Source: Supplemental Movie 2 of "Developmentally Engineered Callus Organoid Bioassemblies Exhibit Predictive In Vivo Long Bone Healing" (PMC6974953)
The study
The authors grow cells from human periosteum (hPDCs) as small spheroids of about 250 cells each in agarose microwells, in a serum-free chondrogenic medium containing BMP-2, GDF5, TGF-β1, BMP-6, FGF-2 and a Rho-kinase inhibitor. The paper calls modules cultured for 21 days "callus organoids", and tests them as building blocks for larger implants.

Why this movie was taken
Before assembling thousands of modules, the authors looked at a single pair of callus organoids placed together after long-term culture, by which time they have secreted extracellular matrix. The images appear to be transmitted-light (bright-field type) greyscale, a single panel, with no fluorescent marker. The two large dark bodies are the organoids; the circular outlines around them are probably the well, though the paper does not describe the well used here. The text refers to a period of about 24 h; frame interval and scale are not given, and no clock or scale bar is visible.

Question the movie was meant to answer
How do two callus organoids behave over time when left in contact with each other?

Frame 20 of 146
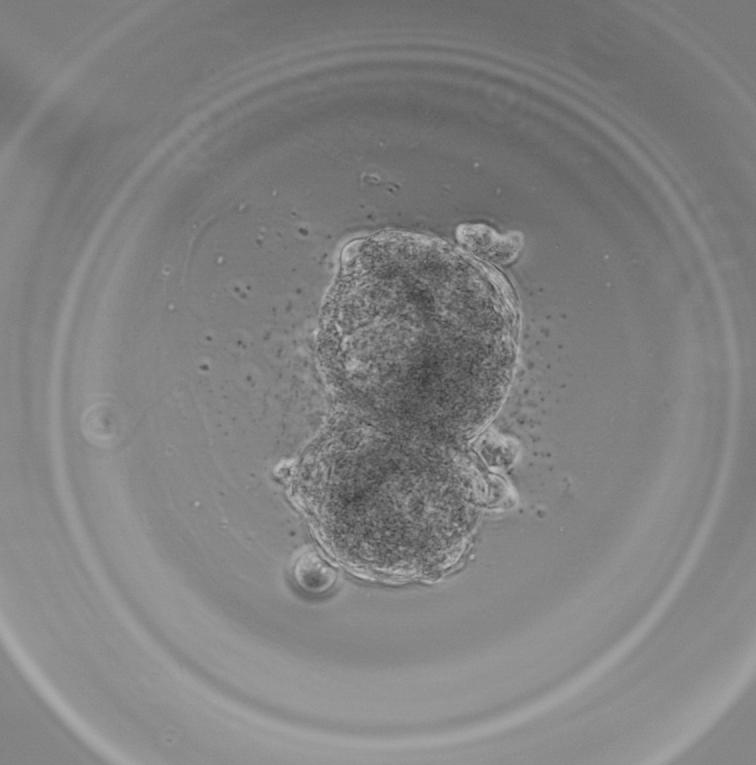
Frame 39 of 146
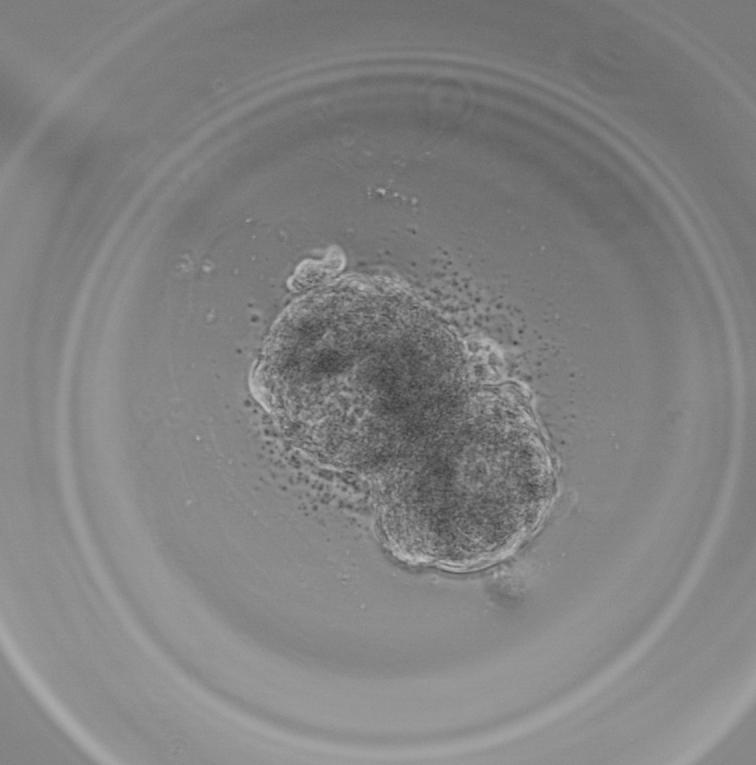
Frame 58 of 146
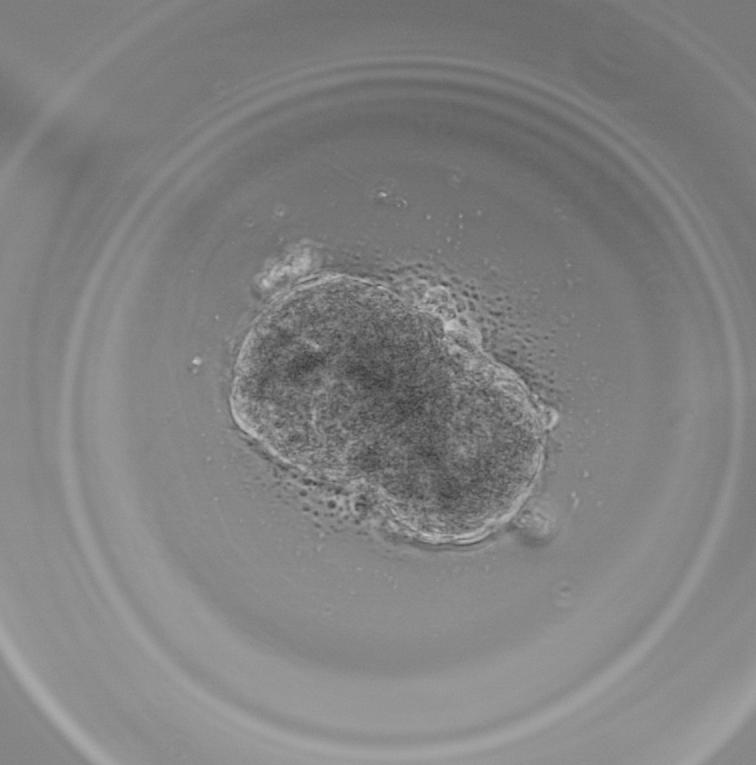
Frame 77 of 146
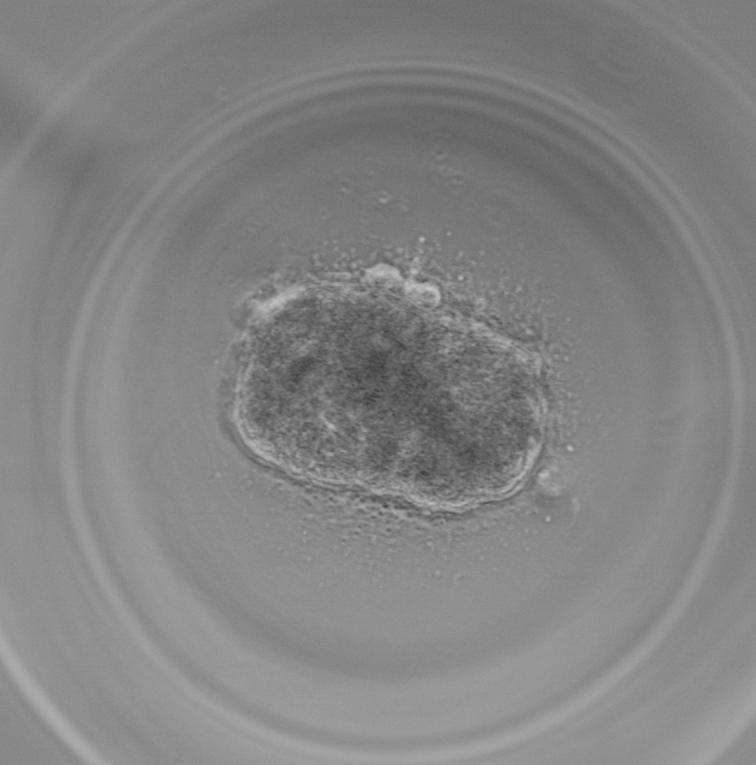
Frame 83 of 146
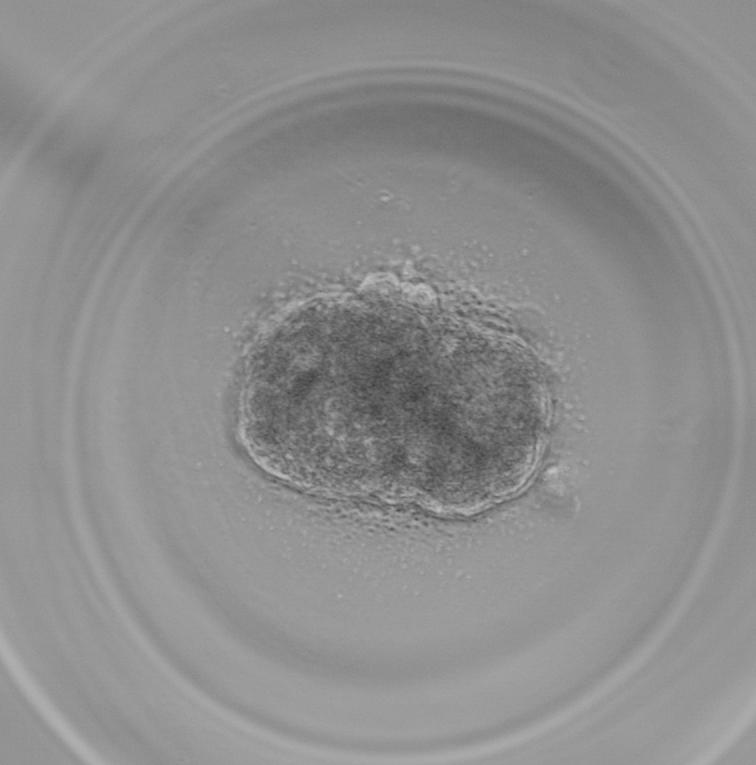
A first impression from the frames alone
The dark band runs obliquely and predates full fusion, so it is probably not simply the interface. Seen: by frames 9-17 dense tissue already lies on one side of the larger organoid and reaches into the neck. By frames 25-38 it runs on into the smaller organoid, more along the pair than across it. At frames 112-133 it still crosses diagonally, with the two pale lobes on opposite sides of the long axis, like a yin-yang. Inference: an interface packed with cells should lie across the neck. An oblique band that co-rotates and is present early fits uneven density inside each organoid (cell-rich versus matrix-rich sides) that happened to line up or joined across the neck. This weakens the notes' comparison with an interface rich in cells. If dense sides join preferentially, cell-rich faces might be the adhesive ones. Overlap in depth could also produce the pattern.

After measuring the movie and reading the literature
Dark band in fused organoids predates their fusion
In one filmed pair of fusing cartilage-like organoids, the dark band across them usually runs nearer the length of the pair than the seam, begins as a separate dark streak in each organoid and turns with the tissue, though the stretch through the neck darkens only as they fuse.

First, the limits. The tests that would settle the cause (two-colour labelling, a view from the side, nuclear and matrix stains, more pairs) cannot be run on this movie. There is one pair, unlabelled, in one focal view.

What was described is there. At frame 1, both organoids (2 of 2) hold their own dark streak, 6° and 2° from the pair axis, with a bright contact zone between them (visible). The smaller organoid's streak is less secure: its measured axis moves to -40° by frame 3 as focus worsens. By about frame 25 the neck has darkened and one band runs through both. Over frames 9-146 the darkest line through the contact lies 10-40° from the pair axis in 118 of 138 frames, and 0-5° in 7. In 13 it is 45-75°, closer to the contact plane; most of these are frames 105-115, where two directions are almost equally dark. A second measure, based on the shape of the dark region, stays within 45° in 79 of 79 sampled frames.

The pattern belongs to the tissue. From frame 25 to 88 both interiors turn by 92-98°, as does the pair (95°), with correlations of 0.85-0.88; without rotation they are 0.04-0.16. Control matches to a mirrored pattern or to the other organoid reach 0.58-0.75, so high correlations alone mean little. From frame 1 to later frames, the same organoid beats its mirror in 8 of 8 comparisons and the other organoid in 7 of 8. Simple thickness gives no tilt, and the tilt remains in 77 of 79 frames after a thickness term is removed. Overlap in depth or a tilted contact plane remains possible.

The likeliest reading is that these two organoids were uneven before they met and kept this unevenness, while the bridge through the neck formed during fusion. Sections of other organoids in the paper show off-centre matrix and uneven nuclei. Calling the dark tissue cell-rich is inference. The nearest work, on similar doublets, reports more cells at the interface between matrix modules; that may account for the neck and the steeper late arm. The pale lobes began on the same side at frame 1, so the final yin-yang layout was not wholly inherited. Preferential adhesion of dense faces has no support.

The source says only that the organoids fused over 24 h, and none of the figures viewed shows this pair. The value is a caution: a dark band in such a doublet need not be the seam.

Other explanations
(a) Cell-rich interface between two matrix modules, as reported in sections of similar doublets (PMC9461702). For: the neck darkens during fusion; the band separates two pale lobes and becomes more oblique with time; a steep arm in frames 105-115; Fig S3c shows paler modules with nuclei between them. Against: 2/2 organoids have streaks at frame 1; the darkest line is within 40° of the pair axis in 125/138 frames. Sole cause 0.12; contributor in the neck and late frames 0.6. 

(b) Optical thickness or overlap in depth. For: a thicker middle is darker; one focal view; a tilted contact plane is possible. Against: the sphere null gives 0°; an edge-distance term explains 3-36% of interior variance (median 15%, 83 frames) and the residual stays oblique in 77/79. Main cause 0.2. 

(c) Fixed illumination, halo or focus. Against: the pattern turns ~95° and correlation is near zero unrotated. Under 0.03 for the pattern; overall late darkening may be optical. 

(d) Flow, shear or relative rotation. For: the tilt grows; pale lobes change from the same side to opposite sides after frame 1; matched turns differ from the pair turn by up to 16°. Against: both interiors turn by similar amounts from 25 to 88; axis fitting and the frame-8 refocus could cause some of this. Contributor 0.25. 

(e) Dead cells or dense debris: no viability label, cannot tell.

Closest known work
Nearest: PMC9461702 (opened, passages), sharing authors with the source; cartilaginous doublets in agarose microwells, days 1-21. Same: transparent regions from day 7 read as possible matrix; sections at 48 h with two matrix modules and more cells at the interface; doublet rotation measured. Left as new: separate dark streaks before merging, and the angle of the later band to the contact plane, in one pair. No mention of either in the passages read; its figures and videos could not be viewed here and may show it.

PMC13579038 (opened, passages): more mature spheroids keep residual interfaces on H&E; no earlier internal streaks found. 

PMC8596109 (opened, passages): hMSCs enter the fusion region, chondrocyte interfaces largely lack nuclei; no oblique band found. 

PMC6974953: source, opened.

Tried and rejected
Automatic darkness outline: traced only dark tissue in early frames, replaced by hand fits with 6-px jitter. Thickness as sole cause, and fixed illumination: see rivals. My own first statement, from 15 key frames, that the darkest line is never near the contact plane: wrong once all frames were measured (13/138 at 45-75°). Preferential adhesion: cannot be tested with one pair. A check returned nothing and 26 crashed; neither is used. Searches 17-19, 24-25, 28-29 and 37 found no report of such a band in fusing doublets; they cover openly licensed titles and abstracts only.

